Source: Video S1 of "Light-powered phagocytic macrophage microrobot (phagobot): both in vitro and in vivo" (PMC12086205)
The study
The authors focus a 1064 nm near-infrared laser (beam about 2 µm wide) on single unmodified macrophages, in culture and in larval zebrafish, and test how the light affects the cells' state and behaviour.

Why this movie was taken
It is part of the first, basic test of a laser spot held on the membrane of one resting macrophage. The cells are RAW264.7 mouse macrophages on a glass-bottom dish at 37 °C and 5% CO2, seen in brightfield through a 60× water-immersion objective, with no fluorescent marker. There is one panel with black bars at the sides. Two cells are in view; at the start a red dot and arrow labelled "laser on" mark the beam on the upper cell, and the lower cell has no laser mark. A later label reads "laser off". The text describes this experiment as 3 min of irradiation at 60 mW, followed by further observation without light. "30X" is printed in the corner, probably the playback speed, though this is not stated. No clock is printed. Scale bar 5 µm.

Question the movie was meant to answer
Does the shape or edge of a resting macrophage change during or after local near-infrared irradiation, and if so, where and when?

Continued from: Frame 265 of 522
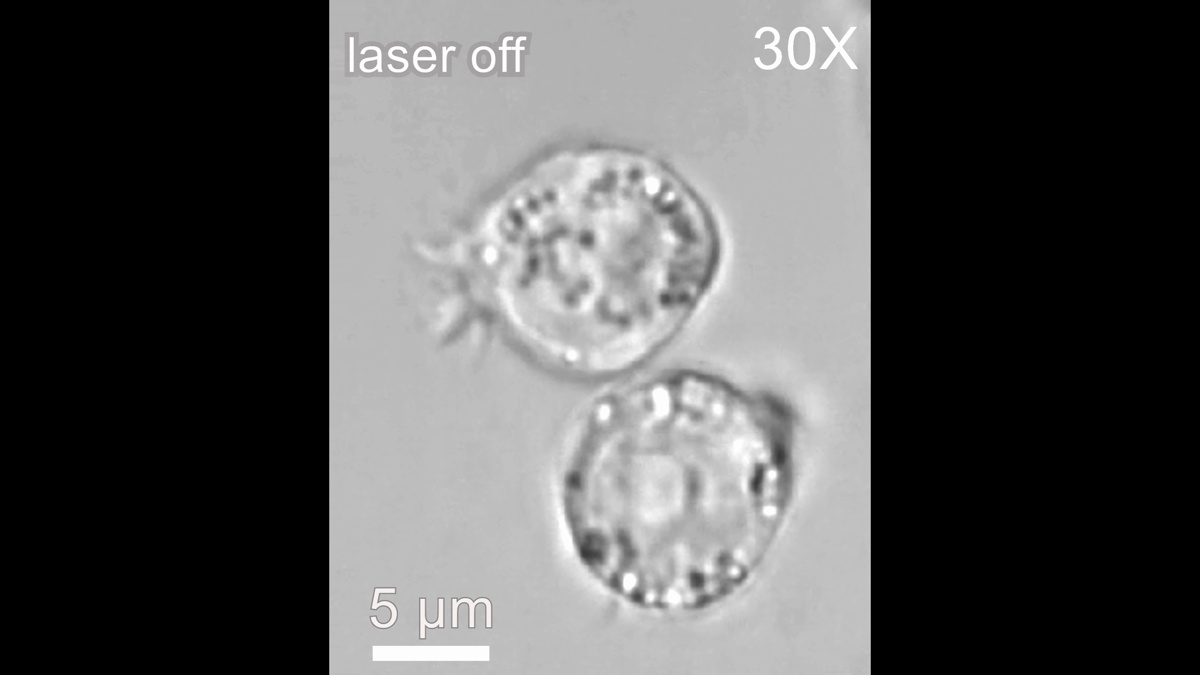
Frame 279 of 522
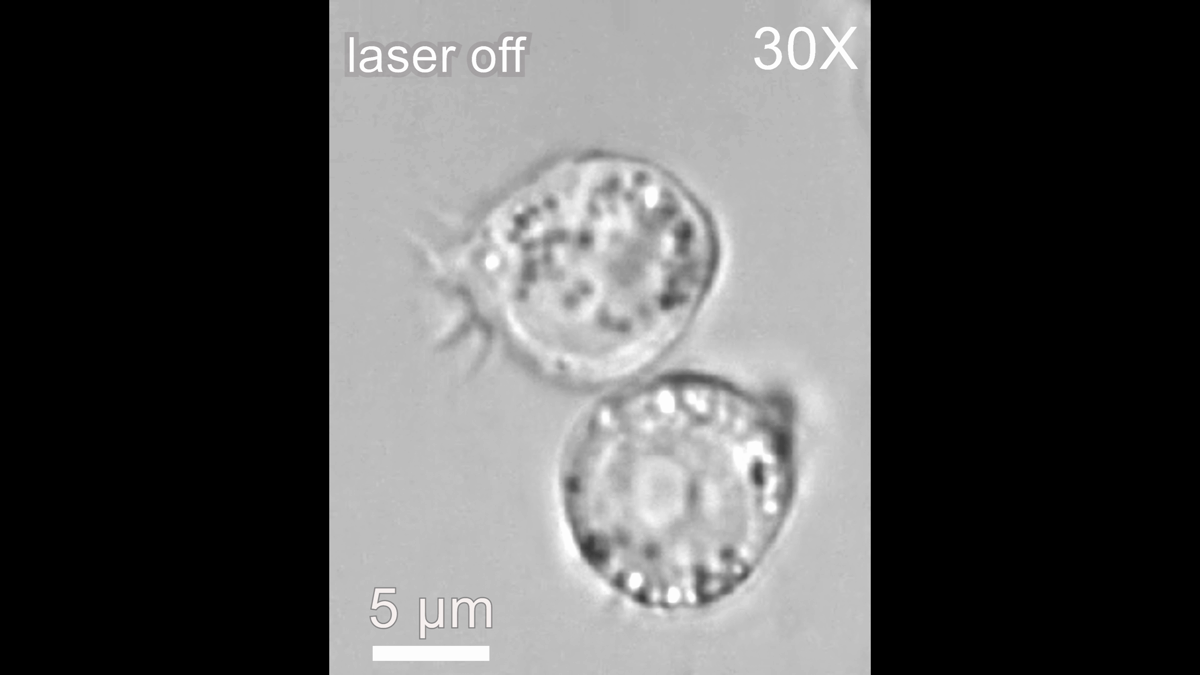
The irradiated macrophage keeps remodelling its front about 1.5-2.5 min after laser-off, but reach hardly increases. In the lower cluster, the finger nearest the body lengthens by roughly 0.5-1 µm, and a faint hair-like process appears above the oldest one. The oldest process thins and looks forked. This fits continued actin nucleation around the former spot, with filopodia-like fingers turning over. However, the process and the lower-edge granule both switch from bright to dark, so tilt or focus may reveal some of this detail.

The body gradually slides 0.2-0.3 µm toward the neighbour, sideways to the fingers, while the far margin stays put. The neighbour's outer margin does not follow, so shared drift does not explain this slide. Slight rolling or cortical tension around a tethered front is possible; the body is not clearly migrating along its protrusions.

The neighbour reshuffles granules and its shoulder ruffle stands more upright, still without a clustered front.

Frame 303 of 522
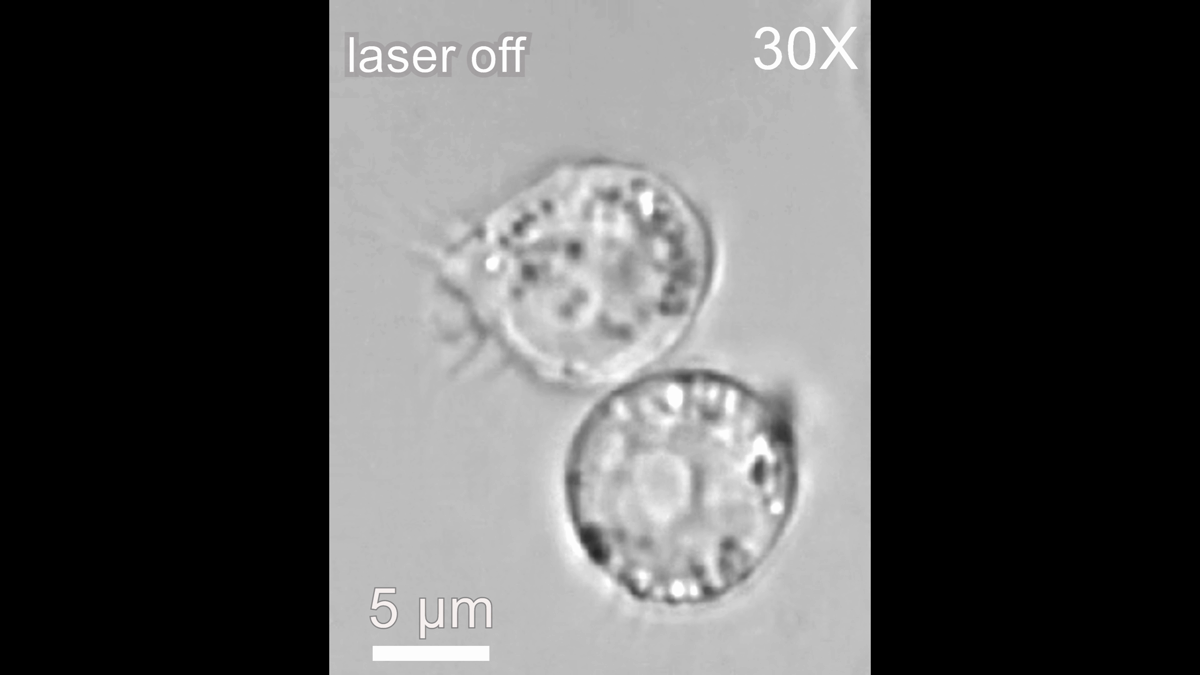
The irradiated macrophage is now shaping its body around the front, about 2-3 min after laser-off. The rounded base of the fingers is drawn out into a cone whose tip advances about 0.6 µm, and its flanks straighten. The far margin follows by only about 0.25 µm and the upper margin drops about 0.3 µm, while the refractile granule barely moves. The cell is therefore tapering, not simply sliding. Actin pushing the base forward while tension from tethered fingers straightens the cortex would explain this, though adhesion cannot be seen here.

Faint hair-like processes now run beyond the cone, probably filopodia, although focus affects how far they can be traced. The lower fingers blur into a looped veil, perhaps membrane joining them. Several granules drift toward the front, but not uniformly, so coherent cytoplasmic streaming is unproven.

The neighbour rounds up, its left and lower margins drawing in about 0.3 µm, and its shoulder ruffle shrinks, without a comparable taper. The two cells' rims now abut with no clear gap between them. Early polarization of the irradiated cell is plausible; migration is not shown.

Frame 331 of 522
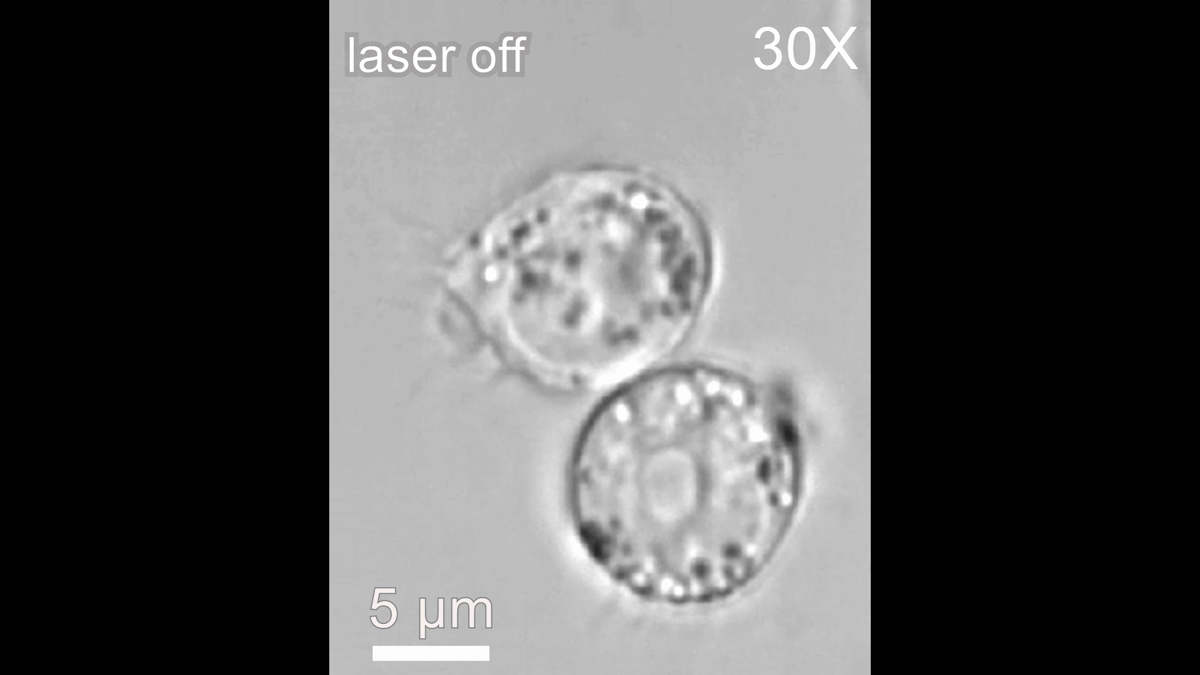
The irradiated macrophage has stopped extending its front and is remodelling it, about 2.5-4 min after laser-off. The cone tip becomes blunter without advancing, and the straight lower fingers fade as the veil at their base resolves into a closed loop about 1.5 µm across. Fingers merging into a curled ruffle could do this; a macropinocytic cup is possible, but no vesicle is seen entering the cell. Some fading may be the fingers tilting out of focus.

The cell contents turn together by about 5°: granules near the front move 0.4-0.5 µm toward the neighbour, while those at the top and lower edge shift in opposite sideways directions. This resembles rotation around a weak adhesion more than streaming toward the front, so the earlier granule drift is weaker evidence for polarization.

The neighbour slides about 0.3 µm, and many of its peripheral granules rearrange or change contrast. Its shoulder ruffle narrows into an upright flap, so it remains active but still forms no cone or finger cluster.

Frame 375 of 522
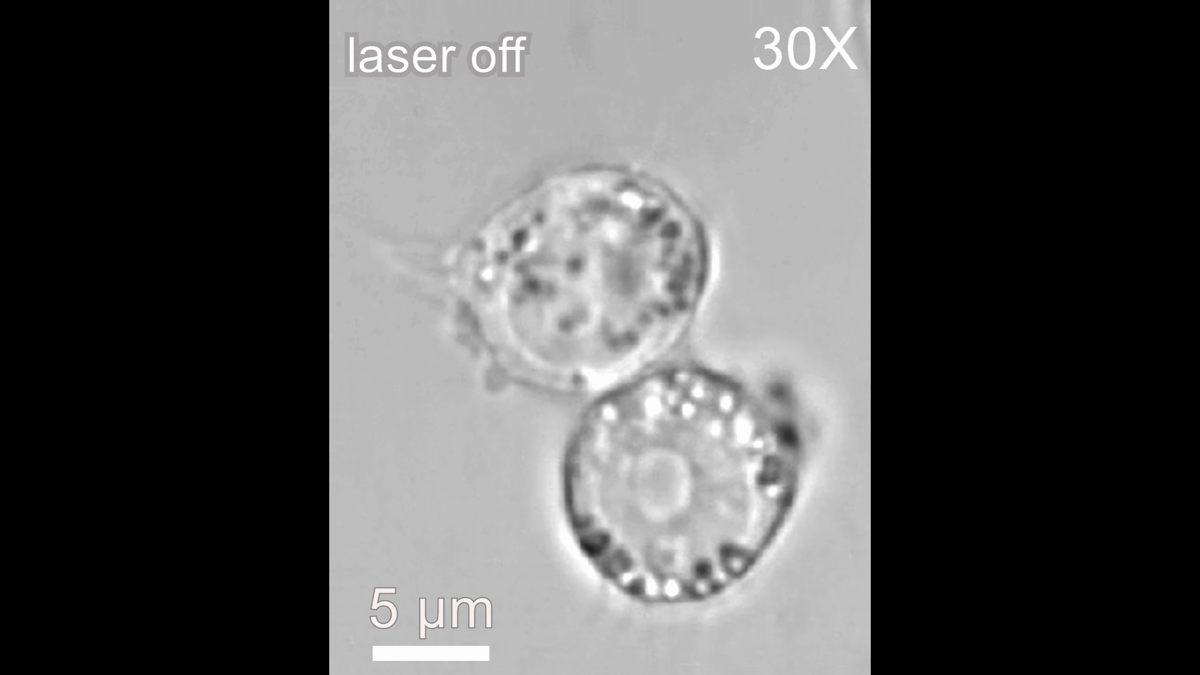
The irradiated macrophage is consolidating its front rather than advancing it, roughly 3-5 min after laser-off. Its cone tip rounds and draws back about 0.3 µm, while the faint hairs there gather into a few longer processes traceable for at least 3 µm. Actin bundling or finger merging could do this, as could fingers tilting into focus. Below them, the looped veil collapses into a dark fold against the margin. No vesicle is seen entering, so a folding ruffle now seems likelier than a macropinocytic cup. A knob under 1 µm wide appears farther along the lower edge, perhaps a small bleb or a shortened finger. With the cone receding, early polarization looks less secure, though the processes remain on the formerly lit side.

The neighbour drifts about 0.3-0.4 µm, carrying its ring along. Its dark granule cluster separates into round vesicles and more bright granules appear near the contact, probably through slight rolling or refocusing. Its shoulder flap splits into two dark patches, but it still forms no comparable front.

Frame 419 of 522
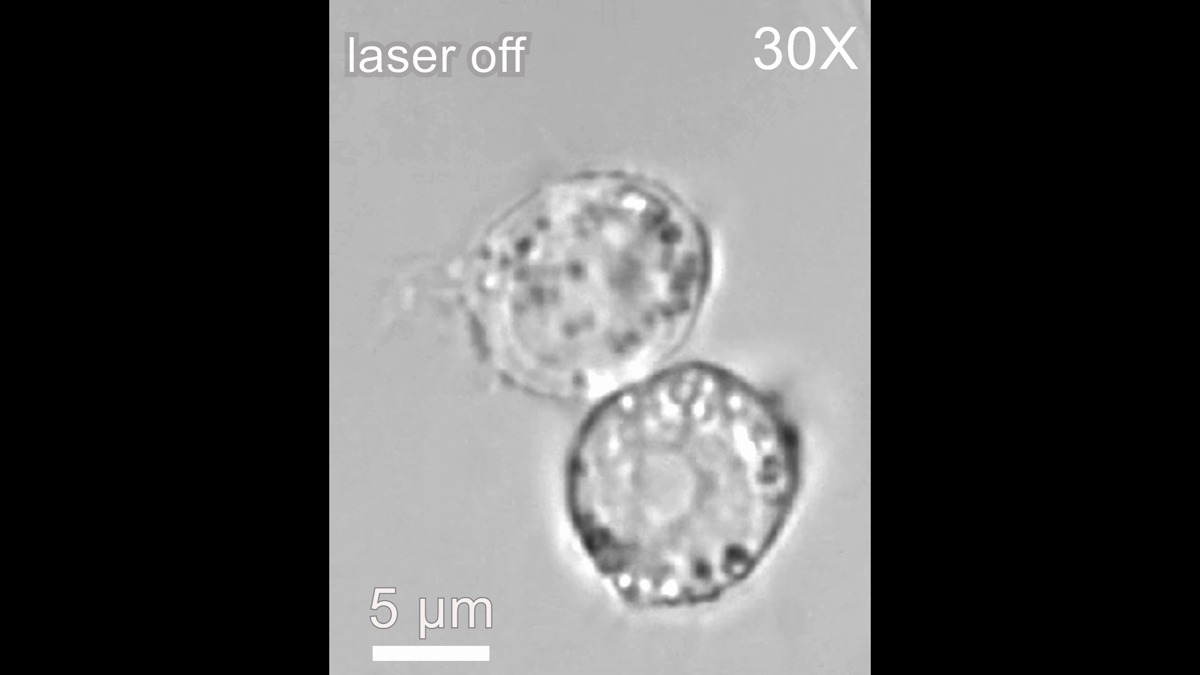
The irradiated macrophage bends its longest process rather than withdrawing it, about 4-6.5 min after laser-off. The long straight hairs first gather into one wavy strand more than 4 µm long. A kink then forms partway along it and moves inward, ending as a bright, beaded tuft close to the cell. Beyond the kink the outer segment fades and swings toward the neighbour's side, so the loss of straight reach is not proof of shortening. In other cells, filopodia sweep and buckle as their actin core twists (PMC8960877); a tip held on the glass while the base moves could bend the strand too. Neither twist nor adhesion can be seen here.

The base draws back about 0.6 µm, bringing the dark fold with it, and the lower knob almost disappears. The far margin stays put, so part of this is local rounding rather than drift. Polarization is weaker, with no migration, but the processes stay on the formerly lit side.

The neighbour stays active. Its margin at the contact peaks briefly and then rounds off, while its shoulder flap shrinks to a dark patch against the rim, as a folding ruffle would. Late on, its lower rim becomes angular and its central ring blurs, probably from slight rolling or refocusing. It still forms no finger cluster.

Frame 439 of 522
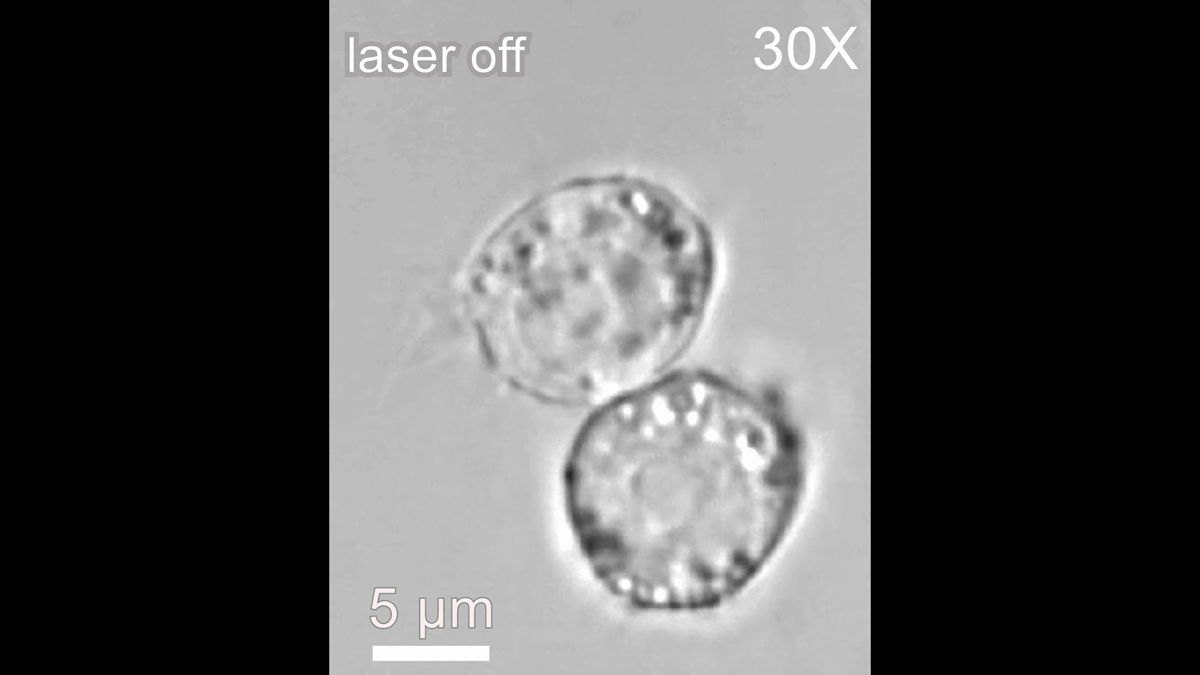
The irradiated macrophage's front now moves with the rest of the cell: about 4-7 min after laser-off, the base, dark fold and far margin all shift about 0.2-0.4 µm toward the neighbour and away from the former spot. This looks like whole-cell drift or rolling. The thin processes keep turning: from the beaded tuft, which dims but remains, the outer strand swings further toward the neighbour's side, and a second straight hair slants from the lower base. Together they are traceable for roughly 4-5 µm. They may be filopodia or thin tethers pulled taut as the body moves away, but adhesion cannot be seen.

The neighbour's shoulder ruffle partly re-forms, with a dark flap standing up and a patch spreading below it. Beneath it, refractile material curves around a dark vesicle-like body under 1 µm wide as a nearby dark pair fades. Granule rearrangement is likelier than proven macropinocytosis, since no uptake is seen and the central ring also loses contrast. The unlit cell still forms no finger cluster.

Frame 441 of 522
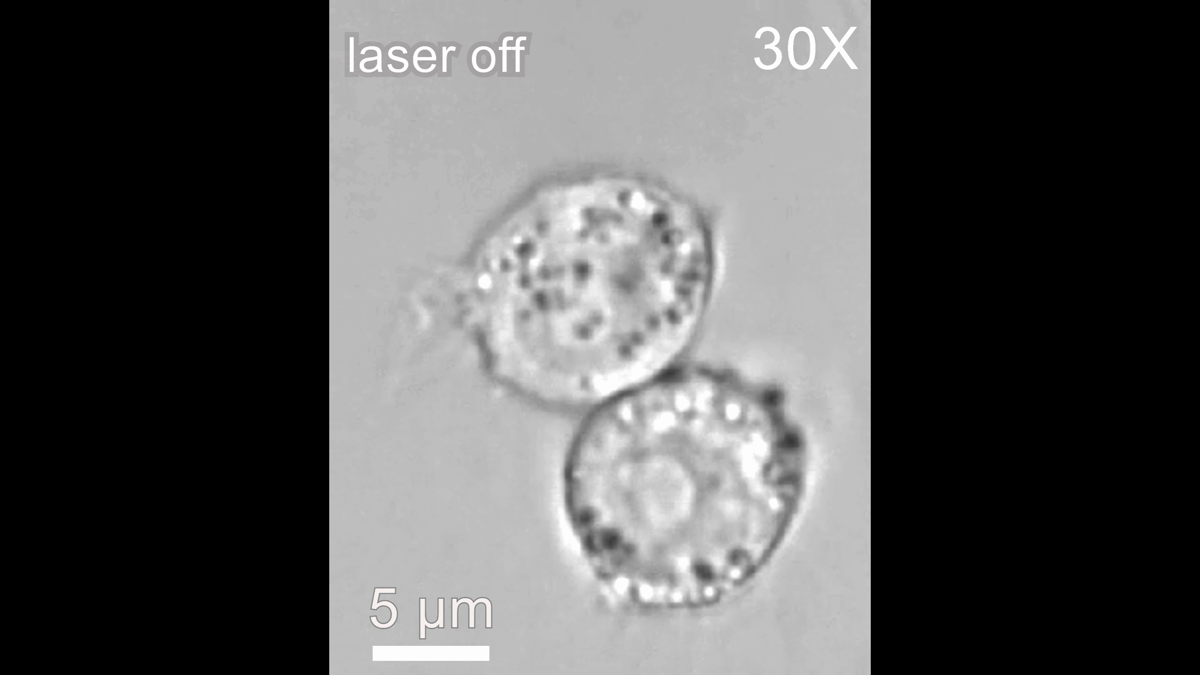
Neither macrophage shows a clear new response over these two frames. Both cells lose halo, change rim contrast and reveal sharper granules together, which points to a shift in focal plane rather than simultaneous remodelling. The contents of both cells move by only about 0.1-0.2 µm, too little to separate from that shift. The whole picture changes in one step, one of the largest in the movie, so some time may also be missing here.

The new plane shows the irradiated cell's front in depth: the curled, knotted tuft stands out more strongly at its base while the long straight hairs remain faintly traceable beyond it. The two therefore coexist, and the front is probably three-dimensional, with a folded ruffle and filopodia-like processes at different heights.

The neighbour's central ring, about 2.4 µm across, returns sharply, so its earlier fading was not loss. The curved material around the dark vesicle-like body is no longer resolved, leaving macropinocytosis unsupported. Its shoulder ruffle persists as dark folds, and faint frayed membrane becomes visible at its lower edge, without a comparable finger cluster.

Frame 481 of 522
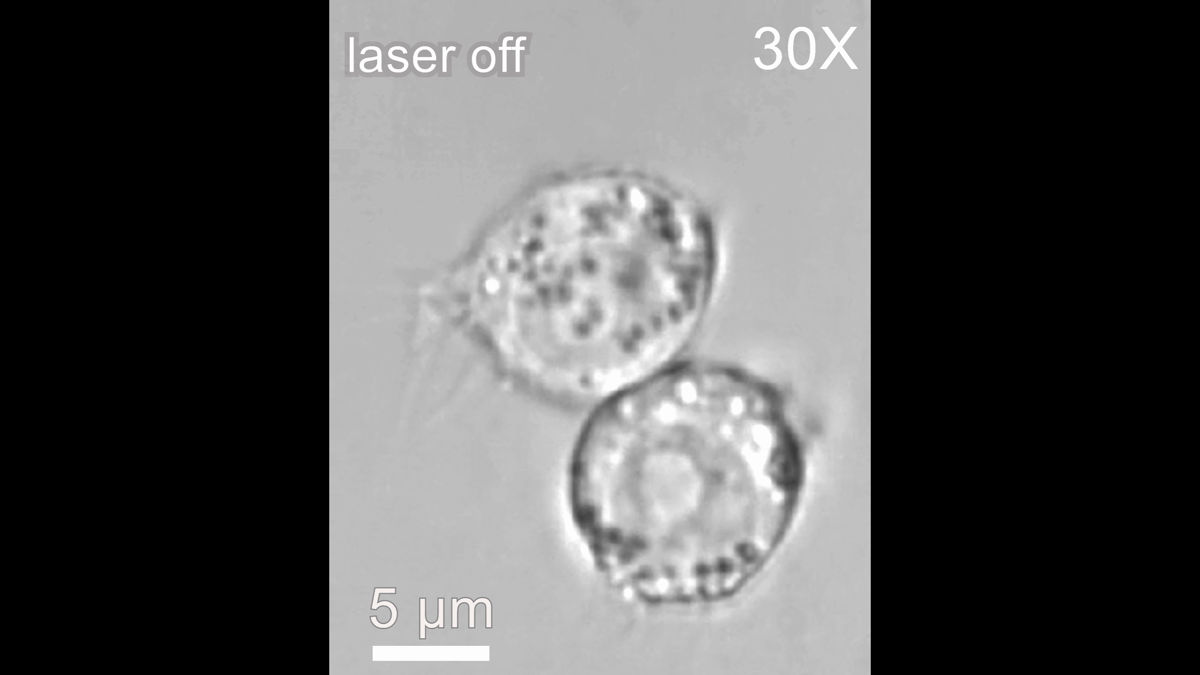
The irradiated macrophage is tapering toward its formerly lit side again, about 5-8 min after laser-off. Its curled tuft gathers into a compact, pointed apex, and the cell's flanks gradually straighten into a cone, while straight hairs fan out from the apex for about 5 µm, most of them slanting toward the neighbour's side. The apex gains little reach, and the refractile granule moves about 0.3 µm inward as the far margin nearly holds still. The cone therefore comes more from the shoulders drawing in than from the front pushing out. Cortical tension around processes anchored to the glass would do this, though adhesion is unseen and focus probably helps reveal the hairs. Polarity recurs, still without migration.

The neighbour smooths its shoulder as separate dark folds merge into one crescent, probably a ruffle folding back, leaving a faint tag outside. Its left margin draws in about 0.2-0.3 µm and its lower granules rearrange, but it forms no comparable cone.

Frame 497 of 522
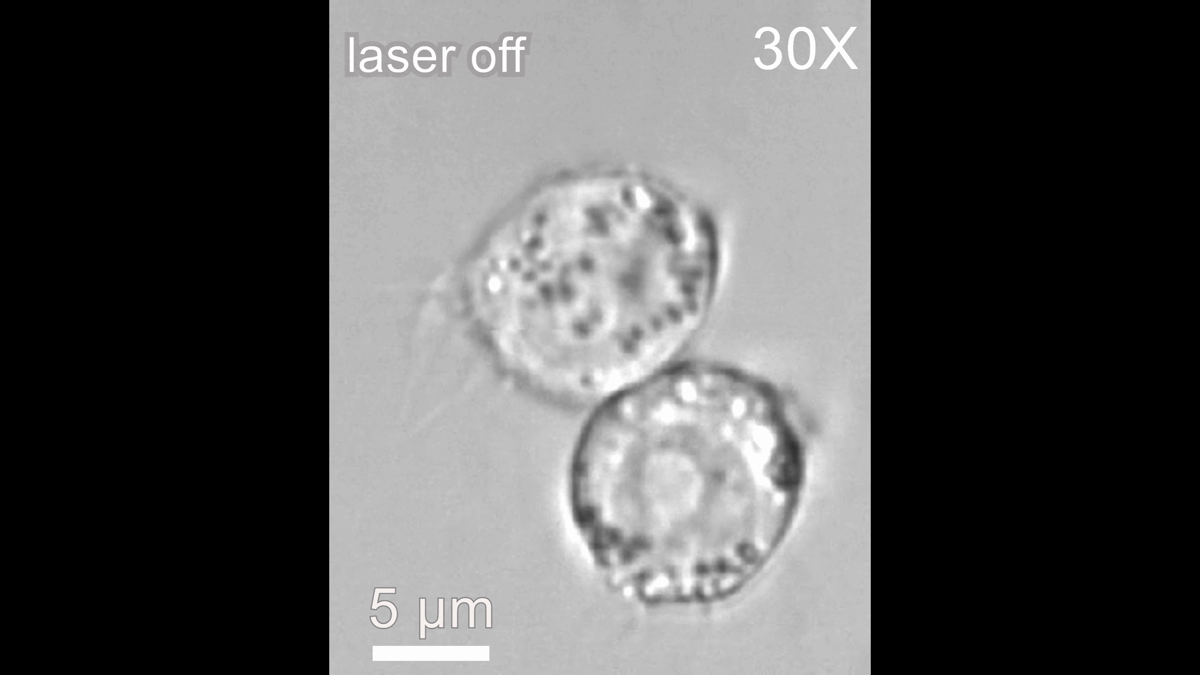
The irradiated macrophage appears to draw in the tip of its cone while its thin processes stay extended, about 5-8.5 min after laser-off. The compact apex loses its point and pulls back about 0.6 µm, leaving a blunter margin. The refractile granule and far margin shift the same way by only about 0.1-0.2 µm, so drift explains little of this. The straight hairs remain traceable for about 5-6 µm, and their outer ends hardly move as their base recedes. That would fit filopodia or retraction fibres anchored to the glass while cortical tension pulls the membrane back, though adhesion is unseen and a slight focus change could blunt the apex too. The cone thus looks like a fluctuating shape, not stable polarity.

The neighbour's tag spreads into a faint veil at its shoulder, probably the ruffle reopening, while its outline and ring hold. The picture is held for about a dozen frames before one late step, so the stillness is probably a stall in the recording, and the retraction's speed cannot be measured.

